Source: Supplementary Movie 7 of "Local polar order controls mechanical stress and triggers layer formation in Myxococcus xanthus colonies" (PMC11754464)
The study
The authors film thin colonies of this rod-shaped gliding soil bacterium, whose cells reverse direction stochastically. They measure cell orientation, velocity, polarity and force, and ask how these relate to colony shape. Cells align with one another; points where the alignment is singular are topological defects, comet-like (+1/2) or triangular (-1/2).

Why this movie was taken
It is part of the traction force microscopy work. Cells lie on a soft polyacrylamide gel (430 Pa shear modulus in the main-text data) with embedded fluorescent beads (not shown), whose displacements give the traction, the shear stress cells exert on the gel. Left: bright field image of the cells. Right: same region, colour map of the number of cell layers (0, 1 or 2), yellow bars for local cell orientation, black arrows for traction. Red markers: +1/2 defects; blue: -1/2 defects. Strain not stated for this movie, probably wild type. Frames 15 s apart, clock 0.25 to 7.75 min. Scale bar 10 µm.

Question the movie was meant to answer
Do traction and the number of cell layers change around a +1/2 defect over time, and if so, where and when?

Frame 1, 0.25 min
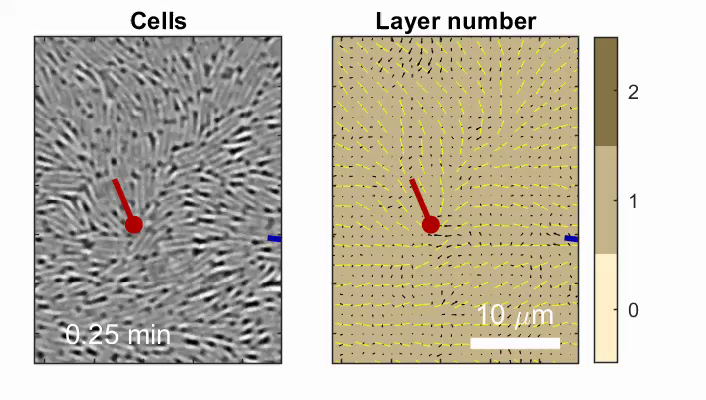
This is a thin sheet of *Myxococcus xanthus*, rod-shaped cells that, from other work, move over surfaces with type IV pili and Agl–Glt focal-adhesion complexes, swapping leading and lagging poles when they reverse. Packed rods align with their neighbours, but because each cell can travel either way along its axis, the sheet behaves like an active nematic. Where alignments cannot be reconciled, defects form. In earlier studies of this species, cells flowed into +1/2 defects and seeded new layers there, while −1/2 defects lost cells and could open holes. Here the soft gel reports the stress cells exert on it, so the experiment can ask whether force and layering change together at a defect.

At present the sheet is an unbroken monolayer: the layer map reads one everywhere. Above the +1/2 core, cells run roughly toward it, forming the comet's tail. Below, they lie across its path, forming the head, with tilted cells on either flank. A −1/2 defect sits at the right edge, joined by a band of nearly horizontal cells. Tractions are mostly small and locally disordered, with somewhat longer arrows beside and just ahead of the core. One frame cannot show whether these persist, or which way cells are moving.

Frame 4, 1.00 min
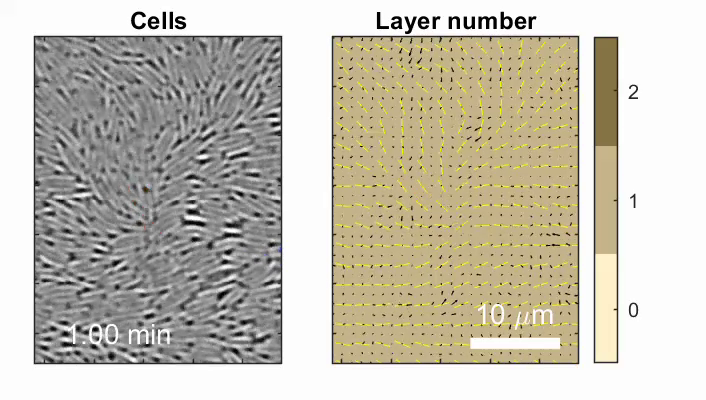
The sheet keeps its comet-like arrangement while individual cells continue to shuffle, so the core drifts rather than fixing on one set of cells. Over the first half minute the +1/2 core moved about 1.5 µm, mostly sideways. By 1.00 min neither defect is marked, but cells above still converge on a band lying across their path. I therefore read the missing +1/2 marker as a lapse in detection, not healing. Annihilation would need the core to meet a −1/2 defect, and the marked one was over 10 µm away, slipping out of view at the edge.

The cells remain one layer deep. The longer tractions seen just ahead of the core have shrunk, while other small clusters appear elsewhere, so those early arrows were not a lasting pattern. Probably, neighbouring cells pulling in opposite directions and reversing largely cancel one another's stress on the gel. No build-up of force or cells is yet evident at the core.

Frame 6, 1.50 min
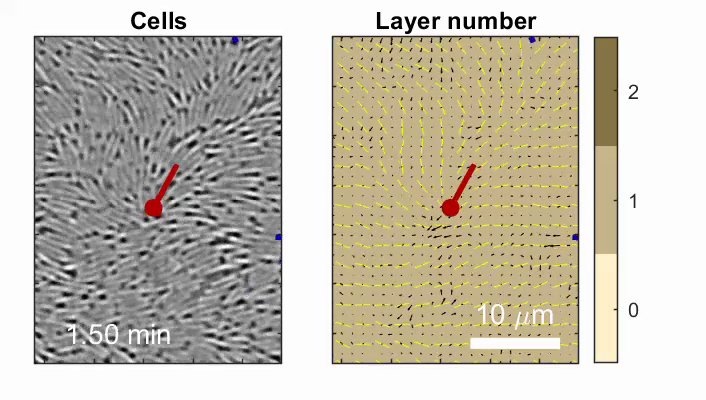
The comet-like defect persists and cells are again loading the gel just ahead of it. The +1/2 core was detected again at 1.25 min, with no −1/2 partner near it, which supports a lapse in detection rather than healing. It lies about 2 µm tailward of where it was last marked at 0.75 min, then moved only about half a micrometre by 1.50 min. Its tail axis had already swung about 30° toward the right flank while unmarked and swung about 30° more by 1.50, so rods around the core probably realigned during the gap.

A small cluster of longer tractions has formed at the head, visible at 1.25 min and stronger now, so force there is intermittent. These arrows lie roughly along the crosswise cells, as expected if rods pull or push along their own axes. Perhaps more neighbours are briefly moving the same way, so their stresses cancel less, but polarity is not shown. Other patches lie farther below, so stress is not exclusive to the core. The sheet remains one layer deep: no extrusion accompanies this rise. The −1/2 marks flicker at the borders, where detection is unreliable.

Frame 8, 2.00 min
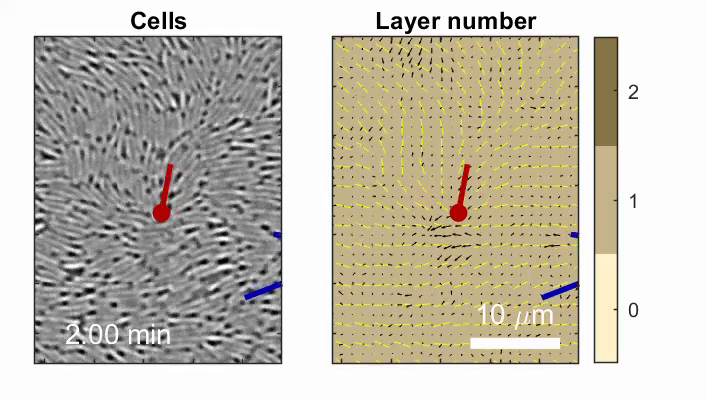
The cells just ahead of the comet head are now loading the gel over a wider area. The patch first seen at 1.25 min has persisted and spread about 4–5 µm ahead of the core, while the patches farther below have weakened. Persistence through successive frames makes this more than flicker, though tractions have also grown near the top of the field, so stress is still not unique to the defect. Many arrows at the head run roughly parallel to one another and to the local cells, consistent with my guess that stresses from neighbours now cancel less. Crowding by cells arriving along the tail could contribute too, but no net inflow can be traced here.

The core shifted about 1 µm, partly headward and partly sideways, and its tail axis swung back by about 20°. The earlier turn therefore looks like a fluctuation from local rod rearrangement rather than lasting reorientation. The sheet stays one layer deep, so sustained loading has not yet lifted cells into a second layer.

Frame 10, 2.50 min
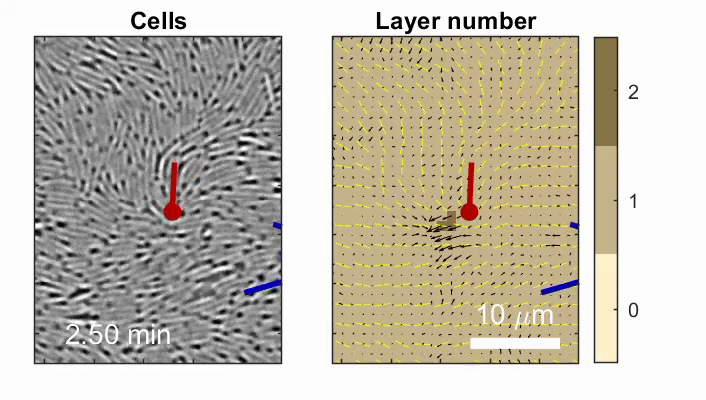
Cells beside the +1/2 core have begun to stack. A two-layer patch roughly 1 µm wide appears at 2.25 min, about 1 µm from where the core lay at 2.00, and by 2.50 it is slightly larger. It spans only a few map elements, so it could still prove transient, but it recurs in nearly the same place. The core has meanwhile drifted about 1 µm away from it, to the opposite flank.

The sustained loading came first: traction built up here about a minute before any cell was scored in a second layer. It is now stronger and more aligned, running largely along the crosswise cells toward the left flank rather than along the comet's axis. Probably, neighbours pushing the same way compress the packed rods until one slips over another. Extra cells could in turn strengthen the traction, so order alone does not prove cause. Rods in the tail now form a sharply curved bundle, while the tail axis swings and returns, indicating rapid local rearrangement.

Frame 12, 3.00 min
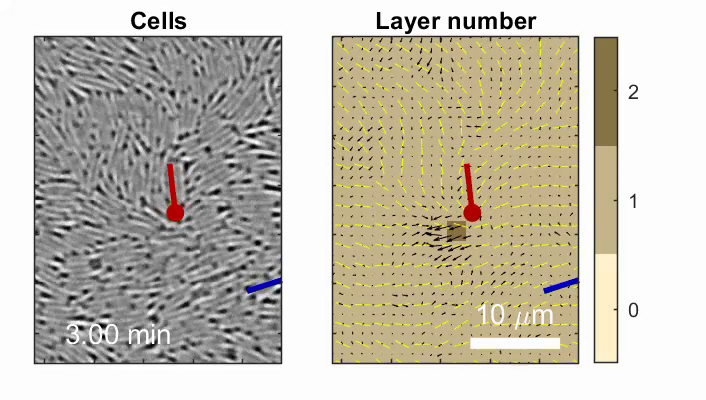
The stacked cells beside the comet core have lasted through four successive frames, so a second layer here now looks real rather than transient. The patch is still tiny, about 2 µm across, less than a typical cell length. It peaked at about 7 µm² at 2.75 min and has since dropped to about 5 µm² by losing its tailward and left-hand parts, while its headward edge held. Probably only one or a few rods have ridden up, and are gliding over their neighbours or being replaced; the bright field does not resolve which.

Loading persists around it, still strong toward the left flank and sustained along its lower edge. If these arrows are stress on the gel, the gel's reaction pushes cells the opposite way, toward the patch and core. That would fit rods driving into the crowded head, though the net motion is not visible.

The core moved less than half a micrometre and its tail turned about 10°. The sharply curved tail bundle has loosened without loss of the defect, so neither loading nor stacking depends on that bend persisting.

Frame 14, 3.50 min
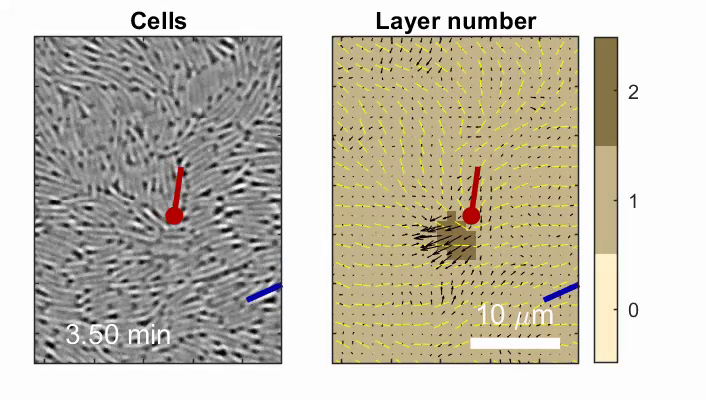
The second layer at the comet head has passed from a foothold to real growth. The stacked area expands from about 5 to roughly 18 µm² in 30 s, with the larger jump in the first 15 s, and now reaches from the left flank to directly ahead of the core. That exceeds one rod's footprint, so several cells have probably climbed up. The headward edge advanced about 2 µm on a map with elements of about 1.1 µm, or roughly 4 µm/min. That is faster than the gliding speed of about 2 µm/min given for this species in other work (PMC10803039), so new lifting probably adds to any spreading over neighbours; the bright field does not separate these.

Traction strengthened alongside, through and just beyond the patch's left side, and its lower part about doubled. Many arrows now slant headward, oblique to the crosswise cells, so my earlier reading of force along rod axes is too simple: contact forces between neighbours, or a mixed upper layer, probably contribute. The core stayed within half a micrometre and its tail turned about 15°, so stacking has not yet displaced the defect.

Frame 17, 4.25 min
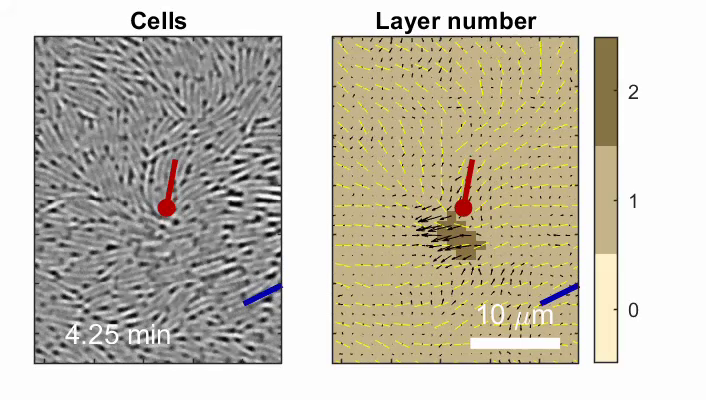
The second layer has stopped expanding and is being reshaped instead. Its area stays near 17–19 µm², but it gains about 1 µm on the right by 3.75 min and loses ground on its lower left by 4.25, leaving a slanted strip from the core into the head. Cells are probably gliding across their neighbours or exchanging between layers, so entry no longer clearly exceeds exit. By 4.25 min short, irregularly curved profiles lie just ahead of the core, plausibly overlapping rods.

Cells still load the gel strongly on the patch's left side, though the headward slant has eased and the arrows lie closer to the axis of the crosswise rods. Loading has also spread tailward along the patch's upper left, and smaller tractions have strengthened below and right of it, so loading now involves more of its surroundings. Strong traction without net growth means force alone does not set the stacking rate.

The core held nearly still until 4.00 min, then shifted about 1 µm tailward and left. Local rod rearrangement or the stack itself could have displaced it.

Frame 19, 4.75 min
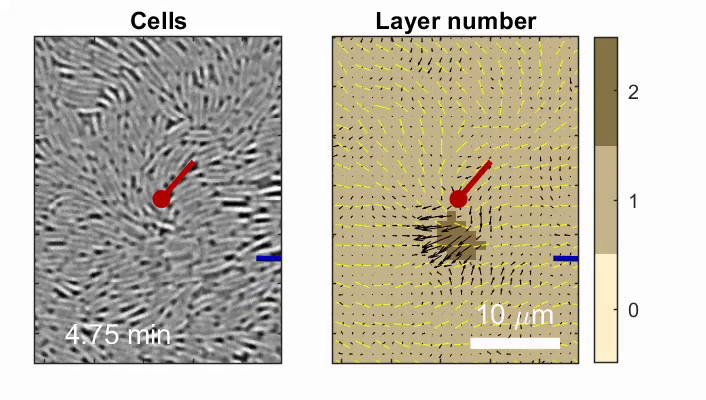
The second layer is holding and filling in while the cells around it load the gel more broadly. It regains about 1 µm along its lower left edge, mostly by 4.75 min, so the earlier loss there was part of ongoing exchange or gliding rather than the start of dispersal.

Traction beneath the stack has strengthened to the highest level so far and again slants headward, so the slant recurs. New headward arrows have built up on the stack's right side, while those below it point back toward it. At the left flank the strong leftward arrows meet weaker ones pointing the opposite way, just beyond the stack's edge. Stress therefore converges around the stack but unequally, with the push toward the left flank far the strongest, so this is not simple one-way pushing. Converging arrows could mean cells dragging the gel along as they crowd in, or propelling themselves outward; traction alone cannot decide.

The core stayed put until 4.50 min, then shifted about 1.4 µm tailward and left as its tail swung roughly 30° toward the right flank. The stack did not follow, so the layer now persists slightly apart from the core, probably sustained by its own cells and neighbours.

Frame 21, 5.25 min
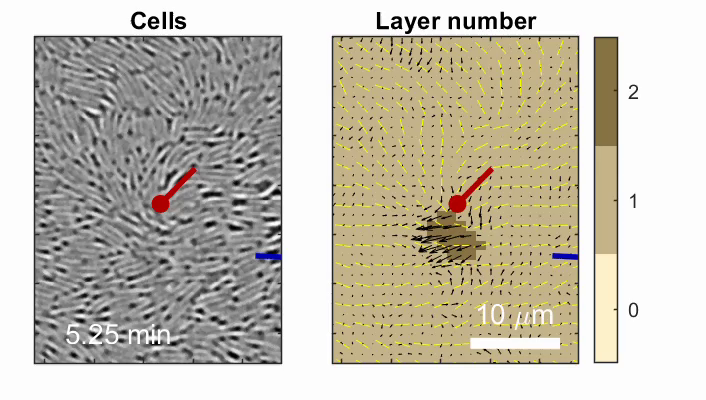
The second layer has resumed growing at the comet core, this time toward the left flank. The stack changed little until 5.00 min, then gained about 1 µm along its upper left side while keeping its right edge, reaching about 23 µm², its largest area so far. Extra rods probably climbed up or glided outward there. The short, bright, uneven profiles ahead of the core had faded by 5.25 min, leaving smoother tilted rods, so cells caught partly on edge may now lie flatter, though a focus change could look similar.

Beneath the stack, traction remains strong but has turned back toward the left flank, its headward slant reduced. Arrows below and to the right have shortened, so the broad loading I described was partly temporary, but the headward arrows beside the core on its right persist. Growth toward the flank where traction points fits a shared directional push, but inflow is not shown.

The core moved about half a micrometre headward by 5.00 min, narrowing its gap from the stack. The separation I noted was therefore a fluctuation, not lasting independence.

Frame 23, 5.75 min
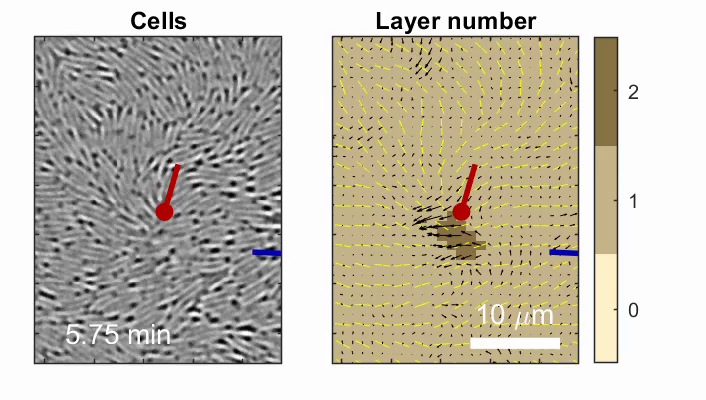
The second layer is now shrinking along its left side, so the recent growth there was not sustained. Its upper left edge begins to retreat by 5.50 min, and by 5.75 min about 1 µm is gone along most of the left flank, roughly a quarter of the stack. The right edge holds. Rods have probably dropped back into the lower layer or glided inward over their neighbours; the bright field cannot distinguish these.

Cells load the gel less overall, with traction across the head down by nearly a third in the same half minute, though it is still well above its level before stacking. The strongest traction has moved tailward to beside the core. Arrows under the stack's lower part weaken and turn parallel to the crosswise cells, and the headward ones to its right are largely gone. Loss at the flank where traction points weakens my earlier link between traction direction and growth. Reversals of a few rods could redistribute the load this quickly.

The tail axis swung about 20° before the core moved roughly 1 µm headward and right, mostly after 5.50 min, bringing core and stack together again. Local realignment may therefore have preceded the shift.

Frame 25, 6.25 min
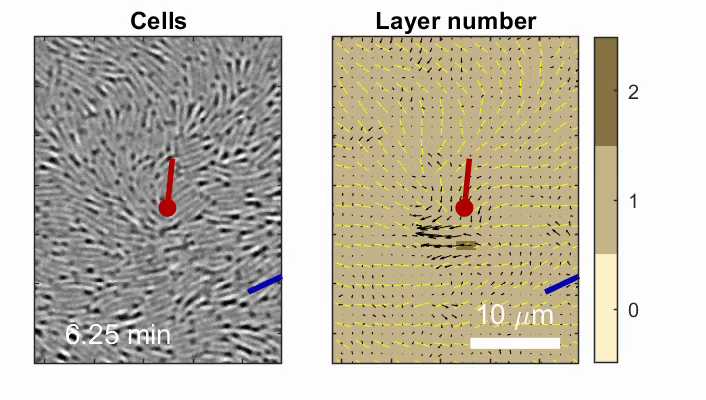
The second layer is collapsing back into the monolayer. Its area falls from about 17 µm² to 10 by 6.00 min and about 2 by 6.25, with the core-side and left parts lost and only a small remnant left about 4 µm ahead of the core. No two-layer patch appears elsewhere, so the upper rods have more likely wedged back between cells below than glided away as a group. Local crowding has probably eased, though density is not measured.

Cells still load the gel ahead and left of the core, parallel to the crosswise rods, where almost no second layer remains, and overall loading has dropped only slightly over this interval. Traction both preceded stacking and now outlasts it, so extra cells are not needed to sustain it, and my suggestion that the layer sustains itself looks wrong. Headward tractions flanking the core have become more evident, while the strongest ones beside its left have weakened. The core moved only about half a micrometre tailward, so the defect survives de-stacking.

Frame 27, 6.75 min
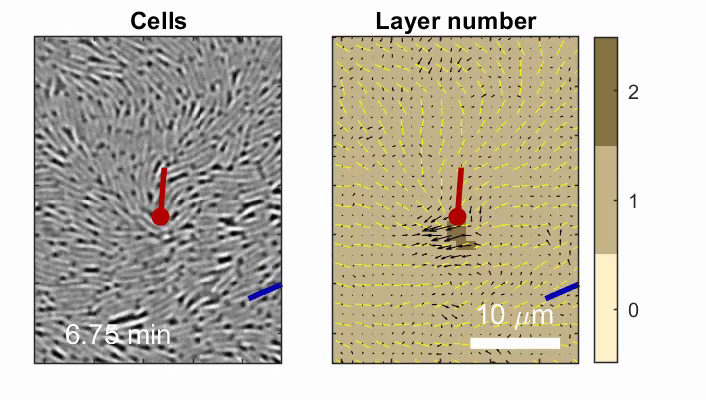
The second layer is rebuilding at the comet core, so the collapse I described was not a complete return to a monolayer. The small remnant ahead of the core neither grew nor vanished by 6.50 min. By 6.75 min the stack had roughly tripled, to about 7 µm², filling the gap back toward the core. Growth this localized suggests that a few rods climbed up, or glided in from the remnant, where cells still converge on the crosswise head. The bright field does not separate these.

Traction left of the core weakened by about a fifth by 6.50 min, then strengthened as the stack regrew, with its headward slant partly returning beneath the new part. Force thus fell a little later than the layer and recovered with it, but it never returned to its level before stacking. Neither is shown to drive the other.

The tail axis swung about 25° toward the right flank and back, while the core moved about 1 µm headward and left, mostly after 6.50 min, carrying it to the stack's edge.

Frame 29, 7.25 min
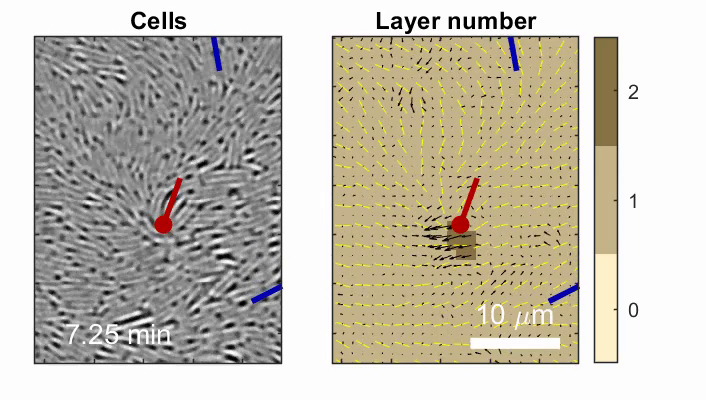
The second layer keeps rebuilding in the comet head, confirming that the collapse was temporary. Its area grows from about 7 to roughly 13 µm² by 7.00 min, by filling in headward and to the right. It then trims slightly, to about 11–12 µm², so entry and exit of rods have probably come close to balance again.

Cells load the gel more strongly under the stack's lower part, mainly toward the left flank, while loading on its left holds steady. The stack grew mostly away from that flank, further weakening any simple link between traction direction and spreading. Headward tractions right of the core fade, while new ones appear farther below and to the right, roughly along tilted rods, so local stress is not confined to the defect.

The tail axis swung about 20° toward the right flank by 7.00 min, and a curved bundle is evident beside it by 7.25. The core advanced almost 1 µm headward over the interval, staying at the stack's edge. Stacking thus recurs at the defect as rods around it rearrange.

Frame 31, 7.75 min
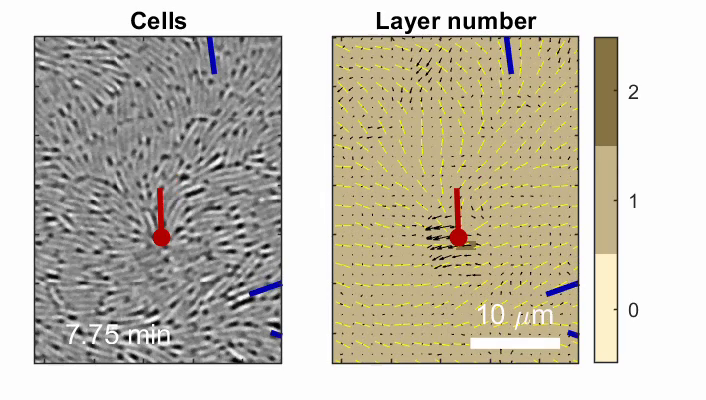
The second layer is collapsing again, so the near-balance of entry and exit I inferred was brief. The stack falls from roughly 11–12 to about 4 µm² by 7.50 min, then to about 2 µm², leaving a sliver just ahead of the core on its right. No other two-layer patch appears, so upper rods have probably slipped back between those below, although some may be hidden under the core marker.

Cells still load the gel toward the left flank, with arrows in nearly the same place, but traction across the head has weakened by about a quarter as the stack above it mostly went. Force therefore follows stacking only partly: it drops with the layer, yet remains above its level before stacking. The tractions farther below and right have faded.

The core advanced about 1.4 µm headward into the former stack area as its tail swung back about 20° and the curved bundle beside it loosened. Over the movie, loading precedes stacking, the two then rise and fall together only loosely, and both concentrate near this defect; loading is the more persistent, while stacking comes and goes.

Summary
*Myxococcus xanthus* rods align with neighbours yet can travel either way along their axes, so the sheet behaves as an active nematic. One +1/2 defect, where tail rods converge on rods lying across their path, persisted throughout; brief marker loss near 1.00 min was probably missed detection. Its core wandered by steps of up to about 1.5 µm between marked frames, and about 2 µm across the gap, while its tail swung back and forth.

The sheet began as a monolayer with small, disordered traction. From 1.25 min, cells loaded the gel just ahead of the core, increasingly toward the left flank. A second layer appeared there at 2.25 min, reached about 18 µm² by 3.50 and, while reshaping, a maximum of about 23 µm² at 5.25, when traction was also near its peak (4.75–5.25). It collapsed to about 2 µm² by 6.25, regrew to about 11–13 by 7.00–7.25, then shrank again by 7.50–7.75. Traction fell to roughly half its peak by the end but stayed above its level before stacking. Areas are approximate, because one map element is about 1.2 µm².

Probably, opposing forces cancel less there and crowded rods ride over one another, then wedge back. Individual rods' climbing and polarity were not resolved.

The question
Yes: both changed, most strongly within about 5 µm of the +1/2 core, in its head and left flank. Traction rose from 1.25 min, about a minute before the first two-layer patch at 2.25. Stacking grew mainly at 3.25–3.50, peaked at 5.25, fell from 5.50 to 6.25, recovered at 6.75–7.00 and fell again by 7.50. Once stacking began, traction broadly rose and fell with the stacked area, but less completely, so it outlasted both collapses in weakened form. Compare 0.25, 2.50, 5.25, 6.25 and 7.75 min.

The movie answers where and when clearly for this defect, but only partly answers whether the pattern is general: it follows one +1/2 defect, and −1/2 defects appear only near the borders. It does not show that traction causes stacking.

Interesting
1. Strong traction points across the comet axis, toward one flank, from 2.50 to 7.75 min. Rods there may share a polarity bias. The asymmetry is clear, its cause uncertain. Track a pole marker with traction, and average many defects to test for a consistent handedness.

2. Stacking nearly vanishes and returns within minutes while traction only weakens. Layering may need an extra trigger, such as crowding or reversal timing. I am confident of the two episodes, not of a rhythm. Label sparse cells, image in three dimensions, and compare nonreversing and hyper-reversing mutants.

3. Tractions converge on the stack, but unequally: the strong push toward the left flank meets only weaker opposing arrows beyond the stack's left edge. The sheet may transmit the rest of the balancing force through cell contacts and spread it over many rods. This is a moderate-confidence guess, because the field is small and traction smoothing could hide opposing stress. Integrate traction over larger fields, infer stress within the layer, and repeat after cutting the sheet beside the patch.

